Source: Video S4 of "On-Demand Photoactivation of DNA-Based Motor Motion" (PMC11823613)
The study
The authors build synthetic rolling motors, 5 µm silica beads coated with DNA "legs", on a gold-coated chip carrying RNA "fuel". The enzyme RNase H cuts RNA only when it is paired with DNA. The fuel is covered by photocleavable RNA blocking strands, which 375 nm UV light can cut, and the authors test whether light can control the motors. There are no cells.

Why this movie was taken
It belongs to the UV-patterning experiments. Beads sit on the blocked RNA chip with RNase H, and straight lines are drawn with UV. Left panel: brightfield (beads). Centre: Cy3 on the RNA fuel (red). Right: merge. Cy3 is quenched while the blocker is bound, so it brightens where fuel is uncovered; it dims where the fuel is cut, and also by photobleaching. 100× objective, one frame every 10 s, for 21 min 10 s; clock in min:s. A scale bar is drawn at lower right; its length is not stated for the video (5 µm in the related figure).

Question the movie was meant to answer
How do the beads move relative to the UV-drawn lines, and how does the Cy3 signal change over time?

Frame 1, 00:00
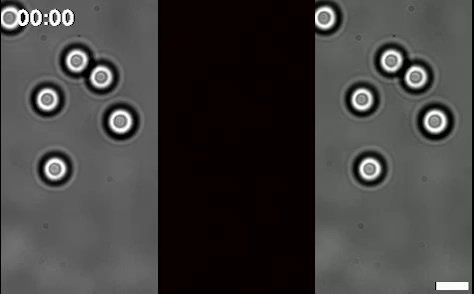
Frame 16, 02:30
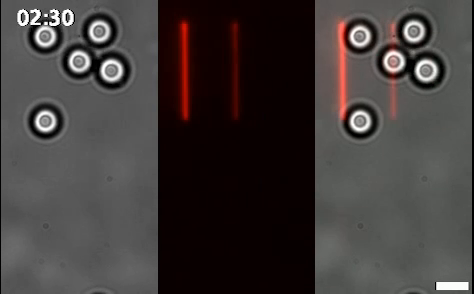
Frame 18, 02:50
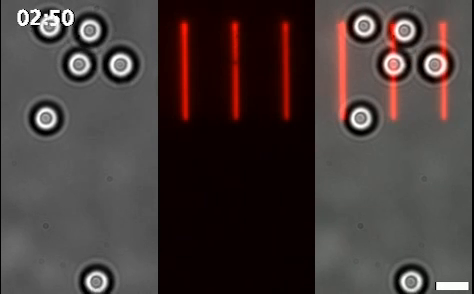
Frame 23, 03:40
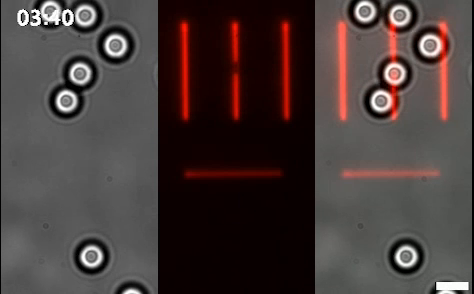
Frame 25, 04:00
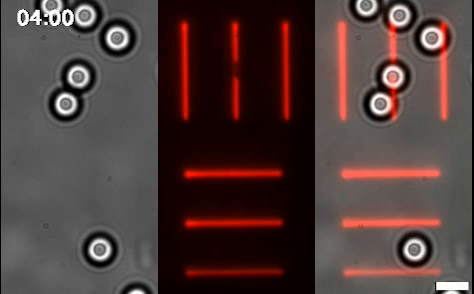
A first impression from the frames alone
A bead already parked on the blocked chip starts cutting and rolling in place within tens of seconds of uncaging. Seen: from 00:00 to 02:30 this bead stays almost still while neighbours drift past and touch it. Cy3 appears across the line at its position at 02:30, a Cy3-poor gap opens there by 02:40, and the gap lengthens with the bead as it advances by 03:40. Inference: the bead was pre-docked, by leaky fuel or nonspecific contact, and light switched it from parked to running. That is a cleaner ON switch than the captures that depended on drift bringing a bead to a line. It suggests that docking, not cleavage, limits the other captures.

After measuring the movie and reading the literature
Already-stuck bead starts moving when light uncovers fuel
One bead that sat still on the blocked chip before any light began losing fuel signal beneath it and rolling within about 20-30 seconds of a UV line being drawn under it, as the authors' deliberately anchored beads also do.

Stated first: there is no movie without RNase H or legs, sampling is 10 s, and there is one clear case, so the cause is untested.

The one bead lying on the middle vertical line really was parked before light. Over 15 frames its step was about 0.6 px (0.1 um) per 10 s, while four neighbours stepped 2-5.5 px, drifted together and sometimes touched it. Fixed marks moved 0.05-0.15 px.

The line appears between frames 15 and 17. Relative to the bead-free left line, Cy3 at the bead is down 13%, 20% and 34% in frames 16, 17 and 18, against off-bead scatter of 1-3%. The bead is moving by frame 18, 20-30 s after exposure, and runs at about 2.1 um/min with the gap lengthening in step. Places bright at frame 18 darken only once the bead arrives, and the vacated site stays dark, so shading is not the whole effect. Off-axis beads cause no gap. In the whole-square movie most beads show about 5% lower Cy3 from first exposure, so optics may add to the earliest dip.

What held the bead is unknown. In the no-UV movie 4 of 24 beads stay parked for nearly the whole half hour, so sticking to the blocked chip is ordinary. Blocked Cy3 is dark, so leak, defect and nonspecific contact cannot be separated. The starting site ends less depleted than the later track, which argues against extensive earlier cutting. Against a general rule, the only other spontaneously parked candidate, in S3, moved about two minutes after Cy3 first rose and paused again. A small sideways shift of our bead at frames 15-17 also coincides with, rather than clearly follows, exposure.

In 5 of 6 later arrivals Cy3 falls within about 10-30 s of contact, while reaching a line took minutes; the sixth is ambiguous. That matches the authors' diffuse-and-bind model. It also means the parked bead's response was not measurably faster, so "cleaner switch" fails. Docking is not sufficient either: bead 12 lost Cy3 beneath it at a line end with little travel.

The source paper plots this bead in Figure 4b and calls it the "vertical" motor. The passages read do not say it was still beforehand. Figure 5's text describes the same behaviour with a photocleavable brake; in Video S8 that bead starts within 20-30 s. What remains is a caveat: one of the three motors highlighted as captured by diffusion was already in place. The useful test is to uncage beneath many spontaneously parked beads, with and without RNase H or legs, at 1 s intervals.

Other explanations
1) Shading/lensing of UV or Cy3 light by the bead: about 5% as the whole effect, but it may add to the first dip. In S3 most beads have about 5% lower Cy3 beneath them from the first exposed frames (mostly 0.91-0.99; bead-free null 1.00 +/- 0.01). Against: the S4 dip reaches 34% by frame 18 and over 50% by frame 20, extends over places that were bright earlier, and persists after the bead leaves. On-axis shading during UV was not tested separately.
2) Site partly eaten through leaked blockers before UV: about 25% as a contributor. For: 13% dip in the first exposed frame; the authors suspect spontaneous blocker release (SI Note 1). Against: the dip deepens quickly, and the start site ends less depleted (98/145) than the later track (about 45/140). Quenched Cy3 hides any pre-UV cutting.
3) UV released a stuck bead, then recaptured: about 10%. For: the 2 px sideways shift at frames 15-17. Against: it stayed on the line and moved at nearly constant speed.
4) Chance pause of a Brownian bead: about 3%. Against: 14 steps of about 0.6 px beside neighbours at 2-5 px.
5) Photobleaching or tracking artefact: about 1%; the rest of the line stays bright.

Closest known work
Nearest, opened: PMC11823613 (source). Same bead plotted in Fig 4b; the engineered stop-to-go design (Fig 5 text, Video S8) gives the same behaviour. What is left as new: only that this bead was unmoving before UV without an engineered brake.
PMC9228586 (opened, matching passages only): model of a polyvalent burnt-bridge motor where a substrate gradient drives ballistic motion and weak gradients stall. Same mechanism class; no light, no pre-parked start.
PMC13046739 (search abstract only, not opened): RNA-fuelled RNase H micro-engine with about 10 s transitions; similar chemistry, different device.
Yehl 2016 and Piranej 2022, named in the SI references, did not appear in the search and were not read.

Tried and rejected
Stage drift: rejected with fixed spots; one window (187,34) gave large apparent jitter, probably from beads crossing it, and was discarded. Shading: tested with off-axis beads and with the bright-then-dark order. Replicate in S3: only about 2 pre-UV frames; the one still bead (rms 0.36 px over its first 4 steps) moved about 8 px at frames 14-20 and paused again, contrast 0.96 to 0.80: counts against a prompt start. Hard-coded horizontal-line positions were wrong and redone from intensity peaks; track 24's ratios (above 1) were discarded. Many S1 tracks looked like faint out-of-focus spots; only the first 24 full-length tracks were counted. The brightness jump at the end of S1 was not used.

